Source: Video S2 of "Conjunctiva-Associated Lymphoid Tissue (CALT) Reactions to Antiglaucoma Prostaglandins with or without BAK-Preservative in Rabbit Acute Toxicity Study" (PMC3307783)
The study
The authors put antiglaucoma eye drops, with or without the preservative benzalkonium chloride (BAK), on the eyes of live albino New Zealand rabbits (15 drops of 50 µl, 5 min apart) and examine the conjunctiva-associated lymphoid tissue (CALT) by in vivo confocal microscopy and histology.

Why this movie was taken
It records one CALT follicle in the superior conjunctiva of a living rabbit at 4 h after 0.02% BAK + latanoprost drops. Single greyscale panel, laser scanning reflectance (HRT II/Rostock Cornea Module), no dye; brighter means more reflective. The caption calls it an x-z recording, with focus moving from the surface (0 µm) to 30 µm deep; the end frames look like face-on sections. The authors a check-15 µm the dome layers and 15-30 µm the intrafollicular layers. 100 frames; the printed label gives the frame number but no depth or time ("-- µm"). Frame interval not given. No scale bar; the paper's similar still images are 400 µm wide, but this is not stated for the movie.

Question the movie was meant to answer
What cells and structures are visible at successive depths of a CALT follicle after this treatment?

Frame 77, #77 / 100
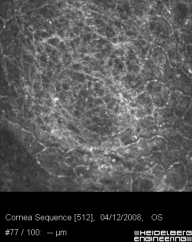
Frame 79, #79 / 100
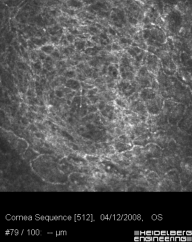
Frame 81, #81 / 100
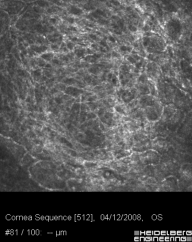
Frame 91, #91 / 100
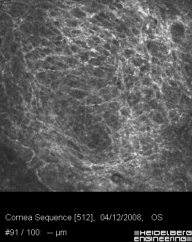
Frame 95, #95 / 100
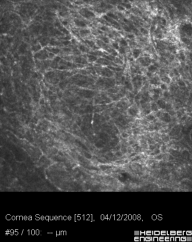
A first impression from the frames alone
A straight strand enters the dim centre and carries bright points at changing positions. Frames: a strand appears along the earlier double-edged dark line (72-77), is long and bright at 80, dim at 81, and bright again at 83. It weakens, returns at 94, and carries a very bright point lower down at 95. At 83 a short oblique body lies in the dim centre beyond its visible lower end. At 97-100 the visible strand sits lower and its end bends toward that side. Inference: this fits a fine capillary penetrating the core with passing blood cells. Established knowledge: follicle centres in other lymphoid tissue are usually poorly vascularised, so a straight penetrating vessel would be notable. A tilted reticular fibre with speckle is the main rival.

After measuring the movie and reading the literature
A small vessel dips through one follicle's core
In one immune-cell follicle in a living rabbit's eye, a thin strand in the dim core flickers with brief bright points, and tracing the flicker suggests a tiny vessel looping through the core and joining the follicle's surrounding vessel network at both ends.

What cannot be tested comes first. There is no vessel stain, no tracer and no fixed-depth recording, so blood against lymph stays inference. The evidence is one strand in one follicle, and the one comparable movie, S4, shows no counterpart (0 of 1).

The first reader saw a thin strand entering the dim core, with bright points at changing places, and proposed a capillary. The observation is confirmed and the interpretation is supported.

After registration, I mapped rapid brightness change. The core is quiet except for one track: a straight limb, a bend and an oblique limb. Tracing it on half the frames and scoring it on the other half, the straight limb beats all 1,000 identically traced random tracks both ways; the oblique limb beats 997 and 1,000. Eighteen bright events fall on the path in 12 of 24 frames, against 0.2 on shifted copies. Four of four neighbouring fibres are brighter on average yet flicker less. A visible perimeter capillary flickers like the track. The body at frame 83 lies on the path revealed by frames 84-100 alone.

Followed back to frame 61, the track joins a branching vessel at one end and the perimeter capillary at the other. Its ends flicker first and its middle later, as a dipping loop would. One bin breaks this order, and the bend is faint, so two overlapping vessels are not excluded.

Some measurements go against the reading. Path signal has a weak link to sharpness (-0.35) and, on the lower limb, to mesh brightness (0.28); the two limbs are only weakly correlated (0.22). The best S4 random track scores 6.94, close to the oblique limb, though not to the straight one. Event brevity is partly imposed by detrending.

The best explanation is a perfused blood capillary loop (vessel about 90%, blood about 75%). The paper already reports fast 'white patterns' in intrafollicular vessels it calls lymphatic, without a vessel stain. All five figures were opened; none shows a core vessel. The nearest result, PMC9745095, finds dense capillaries in fixed mouse lymph-node follicles. What remains new is a label-free living example through a conjunctival follicle's core, with its connections. Nothing here supports a drug effect, a flow speed, or a rule for other follicles. Fixed-focus imaging with an intravascular tracer, plus CD31 and LYVE1 staining, would settle identity.

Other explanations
Tilted reticular fibre plus speckle or depth jitter (about 5%). For: the in-focus stretch shifts with depth, and path signal has a weak link with sharpness (r -0.35 upper, -0.05 lower) and, on the lower limb, with mesh brightness (0.28). Against: 4 of 4 brighter fibres flicker less, and 18 events against 0.2 on shifted paths. Path fluctuation is skewed (1.09) and not persistent (lag-1 -0.13); one nearby fibre gives 0.16 and 0.29.
Lymphatic vessel carrying leukocytes (about 15%): the authors' name for the follicle's beaded lines. For: leukocytes are bright in reflectance. Against: thin calibre, looping network, points gone by the next frame; mouse CALT work places dense lymphatics in close proximity to the follicle. None is decisive.
Immune cells crawling along a fibre (about 2%): would persist between frames; mouse CALT follicle cells move at about 8 um/min.
Separate vessels overlapping in projection instead of one loop: not excluded, chiefly at the bend and at x 100-117.
Registration or compression artefact (<1%): core around the track stays at 2.0; frames 77-100 register at 0.97; frame differences are at least 7.1.

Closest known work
Nearest: PMC9745095 (opened): X-ray tomography of fixed mouse lymph nodes; capillary density in B-cell follicles about 2.2 times that of deep cortical units, mean capillary diameter 7 um. Same: capillaries inside follicles, so one is expected. Differs: lymph node, mouse, fixed, no flow.
PMC3307783 (source, opened): fast circulating points in intrafollicular 'lymphatic' vessels; no core vessel traced.
PMC3869694 (opened): mouse CALT, histology and two-photon; blood vessels and lymphatics close to the follicle; no intrafollicular capillary flow in passages read.
PMC11529254 (opened, review): CALT follicles as lymphocytes in a collagenous network; no core vessel in passages read.
PMC11615350 (opened): germinal-centre light zone called hypoxic; bears on significance only.
PMC13059123 (opened): intravital mouse spleen germinal centres and splenic blood flow; not CALT.
Left as new: one label-free, in vivo example of a flickering vessel through a CALT follicle's dim core, with its joins to the surrounding network.

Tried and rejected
Speed or direction: no point is followed between frames and the interval is unknown. Drug or BAK effect: one follicle, no PBS or untreated movie. The z of 9.2: circular, replaced by the held-out test. 'S4 registers less well': wrong as a general statement; its median registration is 0.98. S4 as a clean negative: no flowing vessel identified in it. Depth jitter: disfavoured, not excluded for every part. A blind-ending vessel: frames 61-76 show the track continuing.

